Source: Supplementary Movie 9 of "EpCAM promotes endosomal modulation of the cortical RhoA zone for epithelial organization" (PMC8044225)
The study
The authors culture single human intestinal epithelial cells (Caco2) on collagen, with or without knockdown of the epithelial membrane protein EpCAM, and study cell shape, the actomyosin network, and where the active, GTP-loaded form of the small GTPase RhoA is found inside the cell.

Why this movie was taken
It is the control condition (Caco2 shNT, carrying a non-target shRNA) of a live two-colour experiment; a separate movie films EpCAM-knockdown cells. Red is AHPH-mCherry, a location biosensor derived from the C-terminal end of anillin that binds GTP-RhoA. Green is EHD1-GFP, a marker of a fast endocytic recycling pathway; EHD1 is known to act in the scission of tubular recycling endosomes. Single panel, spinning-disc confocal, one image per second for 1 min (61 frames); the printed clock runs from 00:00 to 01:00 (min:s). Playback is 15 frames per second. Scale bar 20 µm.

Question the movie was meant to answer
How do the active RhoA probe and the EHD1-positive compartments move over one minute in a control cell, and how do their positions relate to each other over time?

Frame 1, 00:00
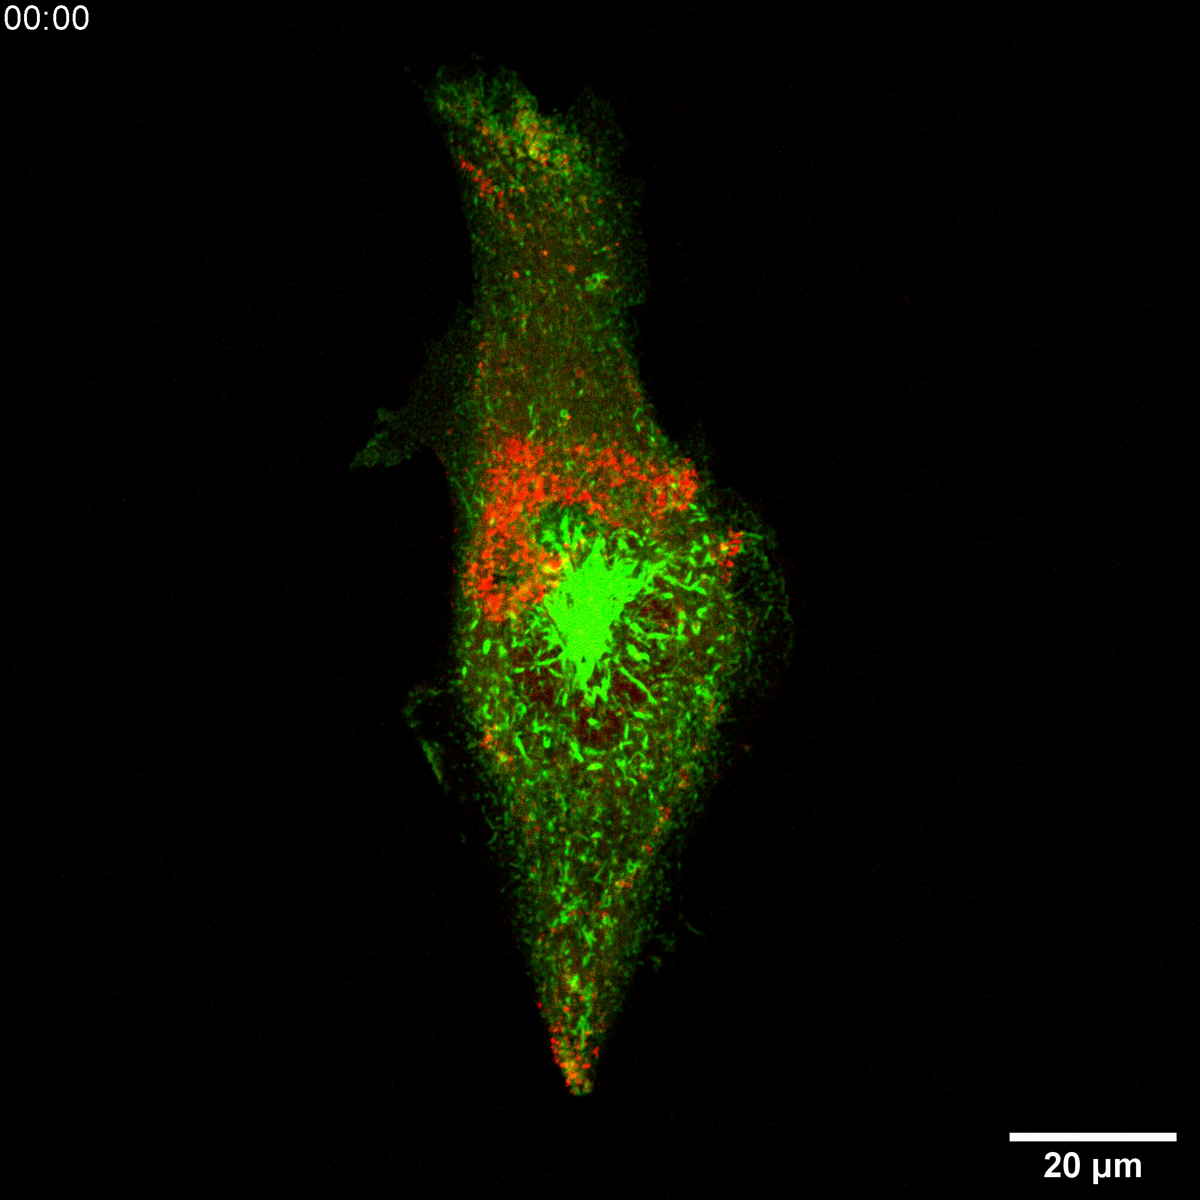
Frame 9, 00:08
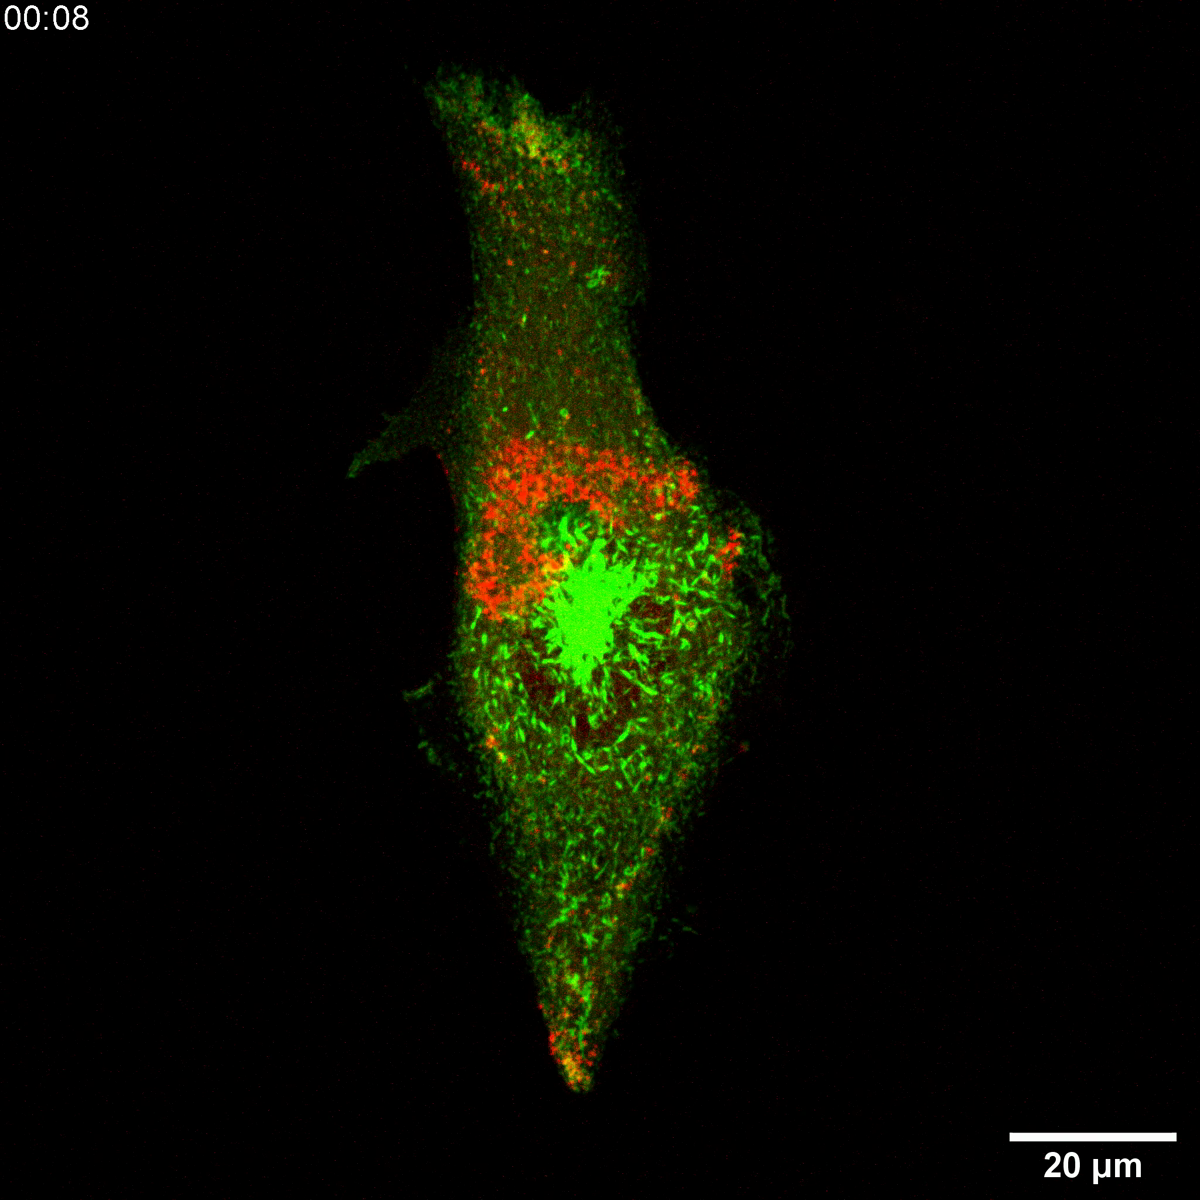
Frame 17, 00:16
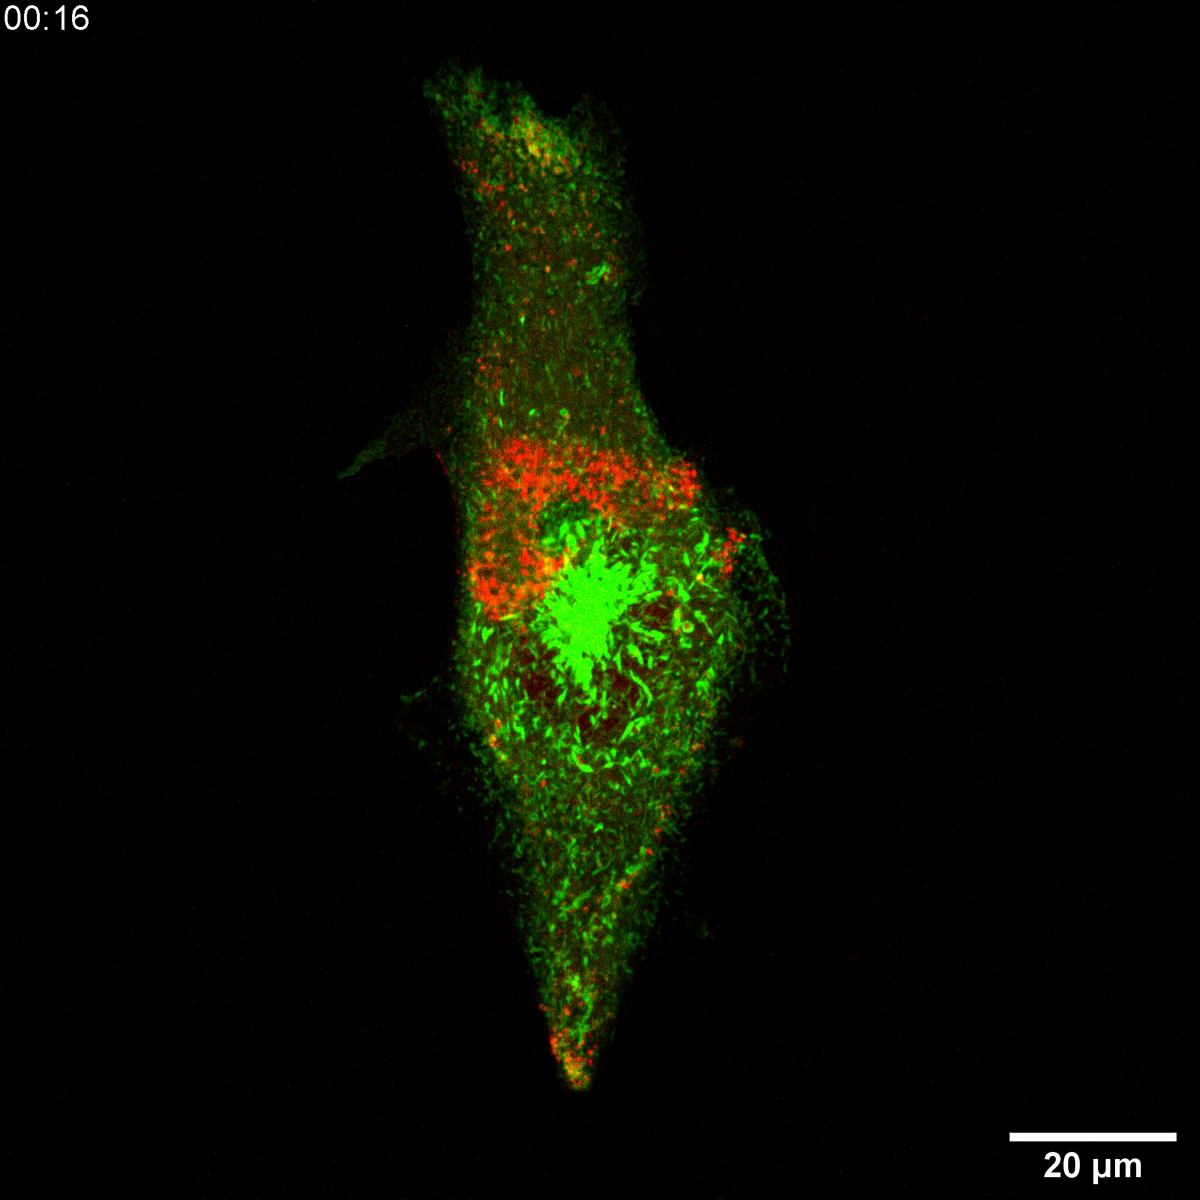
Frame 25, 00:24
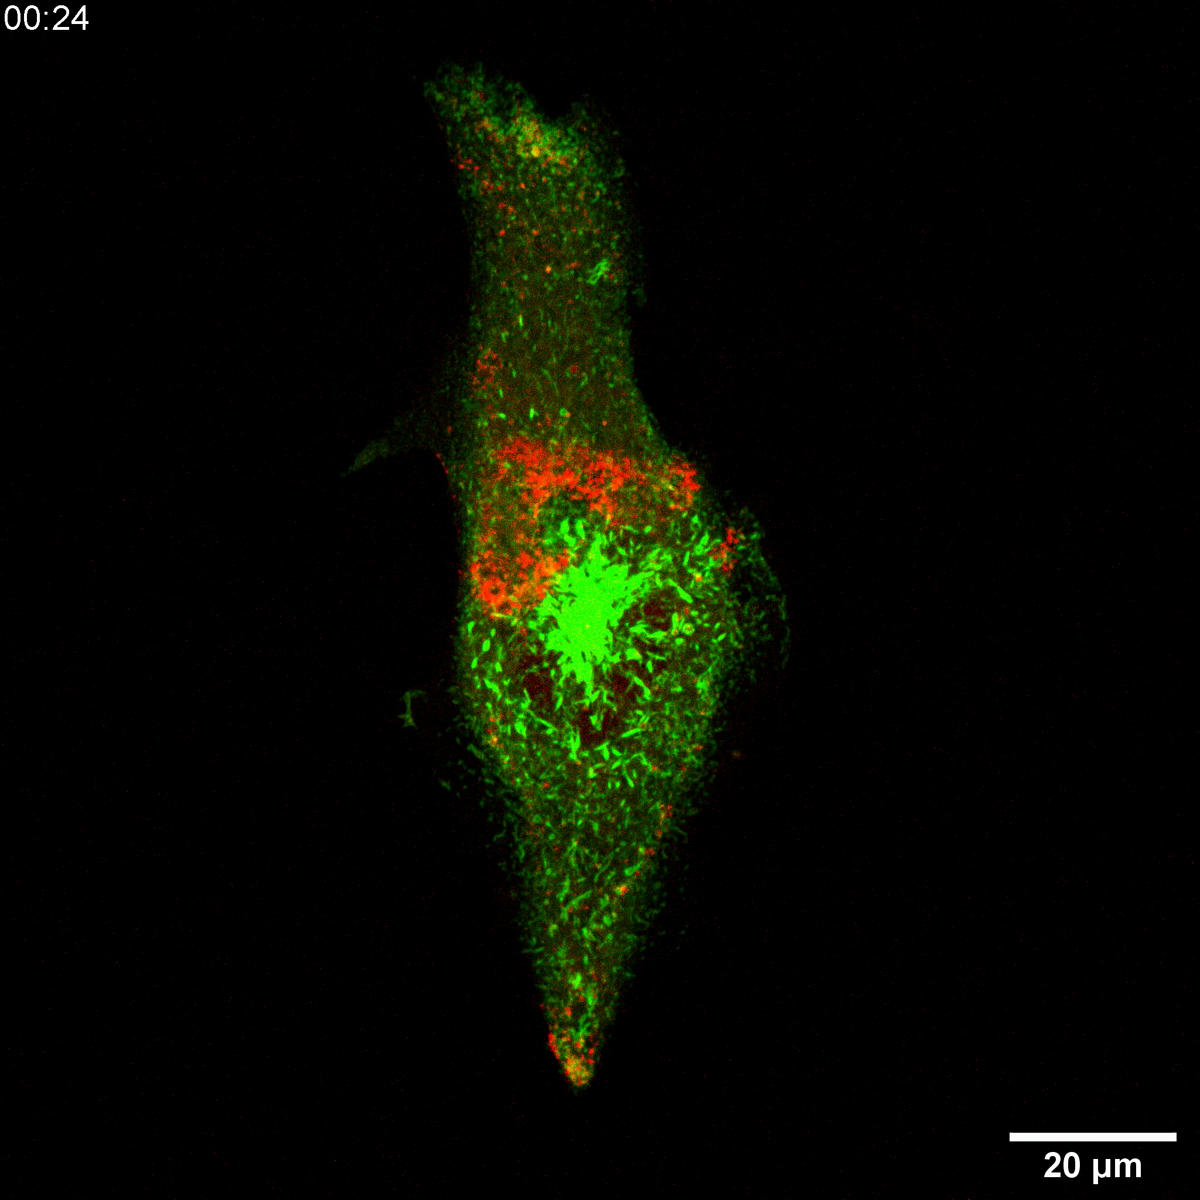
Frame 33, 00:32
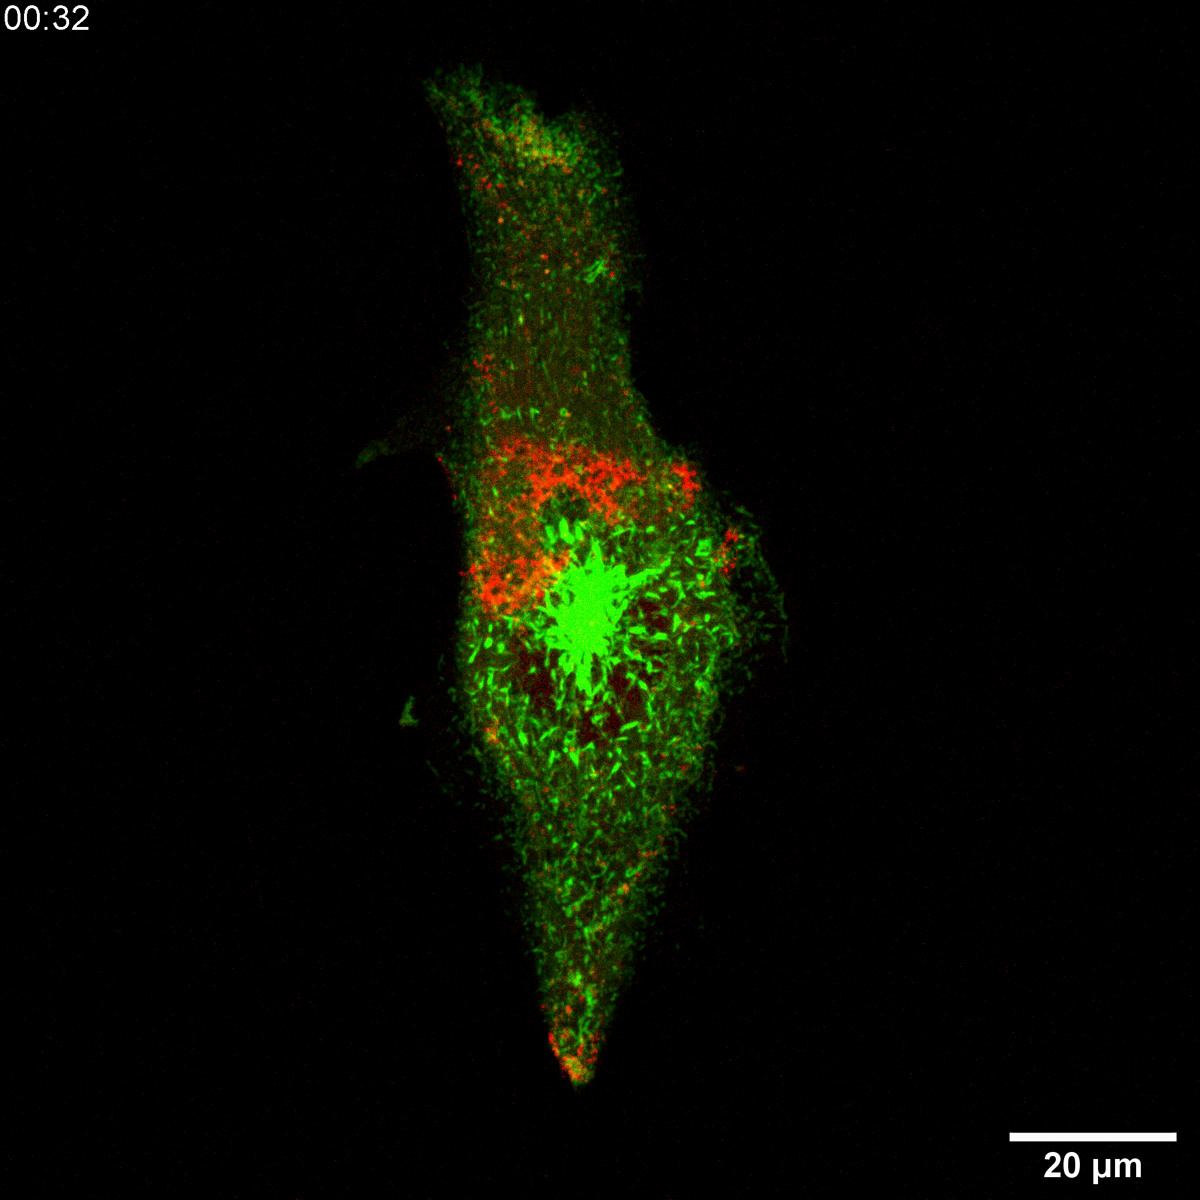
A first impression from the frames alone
A large juxta-hub zone of active RhoA condenses from a crescent into two lobes within a minute without following EHD1. Frames: the brightest AHPH pool lies in a granular crescent beside the EHD1 hub, not at the leading or trailing edge. It loses its arm along the concave edge, then its outer corner, then the middle of its arch, and ends as two lobes with broken clumps between. My earlier measurements found that AHPH summed over the crescent falls no faster than the whole cell bleaches. Knowledge: AHPH binds RhoA-GTP, and most models place active RhoA at the cortex. Inference: active RhoA is being redistributed, either on moving granules or by switching off in one place and on in another. The plane does not show whether this is a patch of cortex above or below the hub or a cluster of internal membranes, and that decides what the pool does.

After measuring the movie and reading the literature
A patch of RhoA-probe signal reshapes within one minute
In one control gut epithelial cell (1 of 6 cells filmed in the opened whole-cell movies), a large patch of RhoA-sensor signal beside the recycling centre fades in one part and brightens in another within a minute while its speckles barely move, but whether the sensor switched places or the cell shifted through the focal plane is untested.

This is one episode in one cell, and the test that would settle its cause, a z-stack with a membrane marker, was not filmed.

The first reader saw a large patch of active-RhoA probe beside the EHD1 recycling hub change shape within a minute. The change is real. The crescent is by far the largest bright AHPH patch in this cell. Its outer corner and left arm fade, the arch above the dark hole brightens, and the gap before the right-hand knob opens and partly refills. But it does not condense: once bleaching is corrected its area stays the same (ratio 0.96), and the arch gains signal.

Bleaching does not explain this. Red elsewhere falls to about 0.69 and the crescent to 0.70, and corrected signal above cytosol stays flat. The rearrangement is about 1.7 times that in the lower cell and twice that of EHD1 in the same place.

The edge of the bright zone advances 8-9 µm in a minute, roughly 0.1-0.2 µm/s with jumps, while the speckles drift at most about 0.02 µm/s; the method recovers an imposed shift. Bulk transport of granules is unlikely. Either probe leaves one place and binds another, or a curved surface slides through the focal plane.

Several measurements favour the second. EHD1-dark voids beside the hub grow 2.6-fold, the footprint shrinks by 10%, and thin peripheral features disappear. Green rises slightly where red falls, beyond a shifted null. Against it, neighbouring regions rise and fall out of phase and the broad top edge stays equally bright. Speckle contrast rises in the fading corner, unlike imposed blur, but it also falls where signal rises, so this test is weak. I put local switching at about 45% and a surface crossing the plane or contraction at about 38%. That is too close to call.

None of the 4 other testable cells shows such a crescent. Tip clusters fade in one of them. The amount of relocation is not special either: the rescue cell scores higher, and a knockdown cell is close to a control.

The paper uses this movie only for brief AHPH-EHD1 contacts. It describes a cortical RhoA zone remodelled over 15 min to 2 h, and its xz views place AHPH on the dome of the cell, which makes the focal-plane rival realistic. Faster Rho pulses and spreading waves are known in other adherent cells. At best this is a new case of a known kind.

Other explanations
1) A curved AHPH-rich surface tilting or moving through the focal plane, or the cell contracting (about 38%). For: EHD1-dark voids beside the hub grow from 18 to 47 µm², footprint shrinks from 3115 to 2793 µm², thin lower-left and right-side features fade (6.2 to 0.4; 12.3 to 6.9), and the rear tip retreats or fades (2.8 to 0.1). Green rises about 13% where red falls and drops about 9% where red rises. A surface crossing a plane also gives a moving edge over stationary speckles. Against: top-fan green is unchanged (39.9 to 40.1); non-monotonic changes; green changes are small beside red ones. Clipped blacks exaggerate loss of faint features.
2) Transport of granules from corner to arch (about 7%). Against: patch velocities at most about 0.02 µm/s. Fast individual vesicles are not excluded.
3) Bleaching or display scaling alone (about 3%). Against: raw gain in the arch, flat corrected total.
4) AHPH on internal membranes or lipid rather than cortical RhoA-GTP (about 7%). EHD1 is sparse in the crescent. Supp Fig 9 shows low overlap with early-endosome, late-endosome and lysosome markers, but in other cells without such a crescent.

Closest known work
Nearest: PMC8044225 (source, opened): same probe and cells, and a cortical RhoA zone remodelled over tens of minutes to hours. Left as new: one cell in which a large non-edge zone is rearranged within a minute.
PMC7380942 (opened in passages): RhoA activity spreading into the cell body of polarised MDA-MB-231 cells (FRET and model). Same: moving RhoA activity in a polarised single cell. Differs: cell type, front-to-rear waves, slower cycle.
PMC7710677 (opened in passages): local Rho activity and contraction pulses in adherent U2OS cells by TIRF. Same: Rho activity changing in place at the membrane. Differs: mostly stimulated via GEF-H1, repeated pulses; here one episode and no myosin.
PMC5362241 (opened in passages): RhoA travelling fronts versus advection at epithelial junctions. Same: front-versus-flow idea. Differs: a stable junctional zone.
PMC9206115 and PMC13646499 (not opened, abstracts): Rho waves in frog and starfish cortex; pulsatile Rho zones in adherent mammalian cells.

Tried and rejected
Bleaching as the sole cause: rejected. 'Condensation': rejected, corrected area ratio 0.96. Whole-cell in-plane drift: near zero. Granule transport: disfavoured, with imposed-shift control. Simple defocus: disfavoured but not rejected, because the contrast test partly tracks brightness. Axial movement of a curved surface: could not be rejected. Positive red-green coupling, as from following EHD1 or bleed-through: not found; coupling is negative, -0.46 against a null of -0.34 to 0.18, 157 shifts. Genotype effect on relocation: not supported, since control (0.124, 0.157) and one knockdown (0.119) overlap and the rescue cell is highest (0.182). Second crescent elsewhere: none seen.

